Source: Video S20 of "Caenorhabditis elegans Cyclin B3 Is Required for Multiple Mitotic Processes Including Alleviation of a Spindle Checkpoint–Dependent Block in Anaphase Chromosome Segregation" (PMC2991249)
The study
The authors deplete CYB-3 by feeding worms bacteria that express double-stranded RNA, film fertilised oocytes and one-cell embryos, and test what CYB-3 does in cell division and how it relates to the spindle checkpoint and to the microtubule motor dynein.

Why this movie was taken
It is the untreated-like reference for dynein behaviour, to be compared with embryos given other RNAi treatments. A one-cell embryo from a control(RNAi) hermaphrodite (empty L4440 vector) of strain OD203 is filmed. Green is GFP::DHC-1, the tagged dynein heavy chain. The strain also carries mCherry::histone H2B for chromosomes, but only green is visible here; the companion movie adds chromosomes. Single panel, with parts of neighbouring objects at the edges. Embryos were cut from the mother, mounted on agarose and imaged by spinning disk confocal. Methods give 30 s between images and 1 µm Z-sections; no clock or scale bar is visible in the supplied frames. Playback is 2.5 frames/s; 21 frames.

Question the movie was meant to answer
Where is dynein heavy chain in a control one-cell embryo, and does its location change over the first division?

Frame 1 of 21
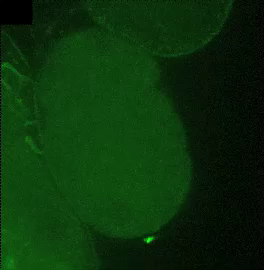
The system is a one-cell C. elegans embryo, in which cytoplasmic dynein, a minus-end-directed microtubule motor, has several jobs. From other work, dynein at the nuclear envelope holds centrosomes to the sperm pronucleus and helps draw the two pronuclei together. Cortical dynein, anchored by the GPR-1/2 and LIN-5 complex, pulls on astral microtubules to position the spindle. Kinetochore dynein helps chromosomes attach; in human and fly cells it also carries checkpoint proteins away, which is less certain in this embryo (PMC5818066). GFP::DHC-1 reports where the motor's heavy chain accumulates. This control embryo, with CYB-3 intact, sets the normal sequence against which CYB-3-depleted embryos can be judged.

At present most dynein in the central embryo appears to be a soluble pool: GFP::DHC-1 fills the cytoplasm almost evenly, with fine speckle and no spindle or paired centrosomes. A faint patch near one pole, about 7% dimmer than its surroundings, is a pronucleus excluding the large motor complex: the companion histone channel of this same embryo fills it with uncondensed chromatin, so mitosis has not begun. The cortex is already uneven, with a shallow fold on one side nearer the opposite pole, a sign of contractility. The embryo's edge has little enrichment, whereas a neighbouring cell or embryo carries a clearer peripheral rim, so signal at the cell boundary is detectable under these conditions.

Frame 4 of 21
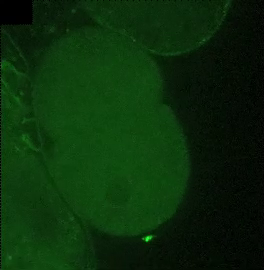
The embryo is polarising its cortex and starting to move a pronucleus, still well before spindle assembly. The faint patch noted earlier has become a clear, round zone that excludes GFP::DHC-1 and has moved inward from its pole by about 9% of the embryo's length over about 90 s. Dynein is not visibly concentrated around it, so this slow movement does not require a large, detectable pool at the envelope. Cytoplasmic flow may contribute, and drift in focus may account for part of the clearer outline.

The cortex has meanwhile sharpened a fold on one side and shifted it toward the pronuclear half, to about mid-embryo, with an indentation appearing opposite. This is probably the pseudocleavage furrow, which in other work forms at the boundary between the myosin-rich anterior cortex and the myosin-depleted posterior (PMC9799973). The fold's direction of travel suggests that the pronucleus lies in the anterior half and is the oocyte's. The companion histone channel supports this: two polar bodies, left by the oocyte's meiosis, lie at this same pole. Dynein remains diffuse, with no obvious enrichment at the fold.

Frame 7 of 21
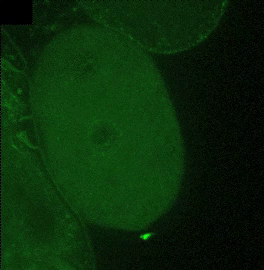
The embryo has entered pronuclear migration proper and is relaxing its pseudocleavage furrow. The oocyte pronucleus crosses just over a quarter of the embryo's length, in successive 30 s steps of about 2, 8 and 17%, and reaches mid-embryo. A second zone excluding GFP::DHC-1 has come into view near the opposite pole. It is the sperm pronucleus: the companion histone channel shows chromatin filling it, opposite the polar bodies, which makes that end posterior. It too edges inward, but far less.

A faint, speckled GFP::DHC-1 rim, about 6% above the nearby cytoplasm, surrounds the traveller during its two fastest steps, updating the earlier note that no dynein was concentrated there. Acceleration toward the partner fits capture by sperm-aster microtubules: in other work, envelope-bound dynein walks toward their minus ends at the centrosomes, pulling the nucleus along. Microtubules are unlabelled here, so that link is inferred.

The fold first deepens further, with its opposite partner, pinching the embryo at its middle; 30 s later it has shallowed, and by the next frame the outline is smooth. This supports pseudocleavage rather than cytokinesis, probably as cortical actomyosin contractility subsides. No spindle is visible.

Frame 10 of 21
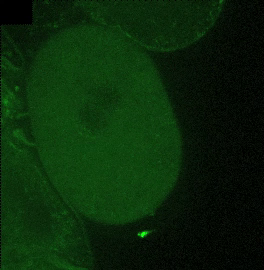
The pronuclei have met in the presumed posterior half, and the joined pair is now centring and rotating. The oocyte pronucleus closes most of the gap in the first 30 s, while the sperm pronucleus moves a shorter distance inward. Over the next 60 s the pair shifts together toward mid-embryo, and the line joining the pronuclei swings from near the long axis to a clear oblique angle. In other work, the two centrosomes sit at the junction between the pronuclei, so this swing would turn the centrosome axis toward the long axis, preparing the spindle to form lengthwise. Dynein pulling on astral microtubules from the cytoplasm and cortex probably supplies the force, but neither microtubules nor centrosomes are resolved here.

GFP::DHC-1 remains largely diffuse, with faint speckles along the oocyte pronucleus's anterior-facing edge. Both pronuclei still exclude dynein and stay distinct, suggesting that their envelopes remain substantial barriers and spindle assembly has not begun.

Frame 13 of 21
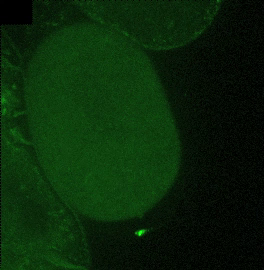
The embryo completes the rotation of its pronuclei and then appears to enter mitosis, losing the barrier that kept dynein out of them. Centring is nearly over: the joined pair stays just posterior of mid-embryo, while over the first 60 s the line between the pronuclei turns from about 43° to about 75° from the long axis. This would bring the unseen centrosomes close to the long axis. Fine GFP::DHC-1 speckles dot the pronuclear region and its margin.

By the second step the two zones blur into one slightly shallower zone, and 30 s later only a trace of exclusion remains. The probable cause is nuclear envelope permeabilisation, driven by mitotic kinases and letting soluble dynein mix in. A focus shift is an unlikely explanation: in the companion channel the condensed chromosomes stay in view while diffuse histone leaves the pronuclei, mostly one frame before the dynein exclusion collapses, and the two sets then gather into one line. In other work, loss of free histone marks this opening (PMC9273622), which gives spindle microtubules and cytoplasmic dynein access to kinetochores. GFP::DHC-1 does not yet mark a clear spindle, centrosomes or chromosome line, so its recruitment there is not yet evident.

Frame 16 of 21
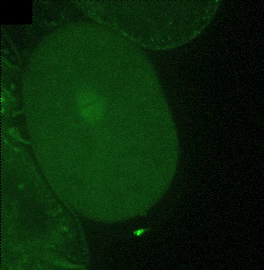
The embryo has built its first mitotic spindle and concentrated dynein on it, reaching metaphase. GFP::DHC-1 goes from near-uniform to a faint patch within 30 s where the pronuclei had been (about 13% above cytoplasm), then a distinct oval (35%), and by 90 s two lobes (about 43%) separated by a thin depleted band. The region that excluded dynein now enriches it, so entry by mixing alone is not enough. Dynein is probably binding spindle microtubules: in other work its build-up follows that of tubulin, and without microtubules only a later signal on chromosomes remains (PMC9273622).

The band runs roughly across the embryo's long axis, and the companion histone channel places the aligned chromosomes exactly on it, making it the metaphase plate. Dynein therefore favours the two half-spindles, with no bright line at the plate. In other work, the dynein recruiter Spindly falls to about 30% of its peak on kinetochores by anaphase onset, though poleward streaming of dynein was not seen in this embryo (PMC5818066); that loss could explain the dark plate. The spindle also slips a few per cent of the embryo's length toward the posterior, a shift that in other work is driven by cortical dynein (PMC5071606) and foreshadows an unequal division. Neither cortical enrichment nor chromosome separation is evident yet.

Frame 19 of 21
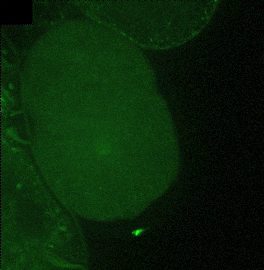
The embryo has left metaphase: its spindle elongates, sheds much of its dynein and is followed by a cleavage furrow. Within 30 s the compact two-lobed GFP::DHC-1 signal becomes a dimmer column drawn out along the long axis. This is anaphase: in the companion channel the chromosomes have already parted into two plates, and dynein lies between and beyond them. By 60 s a compact patch sits just anterior of mid-embryo, with a fainter one about a fifth of the way in from the posterior tip. Both lie outside the chromosome plates, so they are probably dynein at the two spindle poles, about 40% of the embryo's length apart. Their midpoint is posterior of centre. By 90 s only the anterior pole is clear; its partner may be weaker or out of focus.

Dynein probably disperses as falling cyclin–CDK activity alters its binding and the spindle reorganises. In other work, cortical dynein pulls the poles apart at this stage, but no cortical enrichment is visible here.

The cortex starts to dip on one side by 60 s and now indents there, posterior of centre, without obvious dynein accumulation. Its timing after spindle elongation points to cytokinesis, unlike the earlier pseudocleavage fold. The remaining patch lies in the larger prospective daughter, anterior AB.

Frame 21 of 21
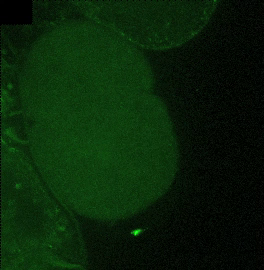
The embryo is driving its cleavage furrow inward while the last concentrated dynein disperses. Over 60 s the cortex deepens its one-sided indentation into a sharp notch, and a shallower one appears on the opposite side, supporting cytokinesis. In other work, an actomyosin ring placed by spindle signals pulls the membrane in, often faster on one side. The two notches define an off-centre plane that would leave a larger, presumably AB, daughter, but the cells are still joined when the movie ends.

The patch of GFP::DHC-1 in the larger half loosens and stretches at 30 s, then almost merges with the cytoplasm. Probably the spindle pole releases dynein as its centrosome shrinks after mitosis, although focus drift could add to the fading. Dynein shows no clear enrichment at the furrow or cortex.

This control therefore shows dynein mainly diffuse, briefly concentrated on the mitotic spindle, then diffuse again: a timed, reversible recruitment.

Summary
Dynein in this control embryo is mostly a soluble pool, which the cell recruits briefly to structures it needs to move or organise. From 0 to 1.5 min (frames 1–4), a cortical fold, probably pseudocleavage, sharpens and the dynein-excluding oocyte pronucleus moves slowly inward from the polar-body end. The fold deepens once more, then is gone by 3 min (frame 7), when that pronucleus has accelerated to mid-embryo with a faint dynein-speckled rim, consistent with known envelope-bound dynein hauling it along sperm-aster microtubules. The pronuclei meet, move toward the centre and rotate between about 3 and 5.5 min. Exclusion collapses by 6 min (frame 13), probably as the nuclear envelopes become permeable. Dynein then builds up on the spindle to about 1.4 times the cytoplasm, forming two lobes around the metaphase plate at 7.5 min (frame 16), while the spindle slips posteriorly. Anaphase has begun by 8 min; the signal elongates and dims to two pole patches, only the anterior one clear by 9 min, as a furrow indents posterior of centre. By 10 min (frame 21) the furrow has deepened but the cell is still joined, and dynein is nearly uniform again. Falling cyclin–CDK activity probably drives the release, though no kinase was reported. Times assume 30 s per frame. Envelope opening to anaphase then takes only about 2 min, against about 3 min in this paper's clocked control and 200 s in other work (PMC5818066), so the embryo ran fast or its frames are wider apart.

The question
Yes, dynein's location changes over the first division. It is diffuse and excluded from pronuclei (frames 1–12), faintly at the traveller's envelope (clearest in frames 6–7), enriched on the spindle (frames 14–16), then dispersing, with a remnant at the poles, through anaphase and furrowing (frames 17–21). The movie answers the broad question clearly for this one embryo, and finer localisation only partly. The companion channel of the same embryo puts the chromosomes on the depleted band, confirming the metaphase plate, and places the anaphase patches outside the separating chromosomes. A small kinetochore pool still cannot be separated from spindle dynein. No distinct cortical enrichment is seen, which does not exclude a small active cortical population. The movie cannot by itself show whether CYB-3 controls any step.

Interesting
1. Dynein enrichment follows loss of pronuclear exclusion, with near-uniform signal between (frames 13–14). Entry and binding are probably separate steps: in other work dynein accumulates after tubulin, among the last of its regulators, mainly on spindle microtubules (PMC9273622). Fairly sure; the chromosomes stay in view throughout, so focus is an unlikely cause. Test with faster stacks alongside tubulin and a nuclear-barrier marker, or depolymerise microtubules.

2. After anaphase, one compact dynein patch persists in the larger, anterior, half while its partner is faint (frames 18–20). A lasting anterior bias is doubtful: in another embryo of this strain, treated with mdf-1+control RNAi, both poles are visible and the posterior one persists as a flattened bar during furrowing. In other work the posterior centrosome flattens as it disassembles while the anterior stays round (PMC13643532). Rocking out of focus is the simpler reading here. Test by quantifying both poles in full Z-stacks with a centrosome marker, with and without PAR polarity or GPR-1/2.

3. The neighbour keeps a speckled GFP::DHC-1 rim throughout, while the filmed embryo's edge stays nearly bare. Cortical dynein may depend on developmental stage, or the rim may be surface or out-of-plane signal. The difference is clear, its meaning uncertain. Test by staging neighbours, adding a membrane marker and depleting LIN-5.

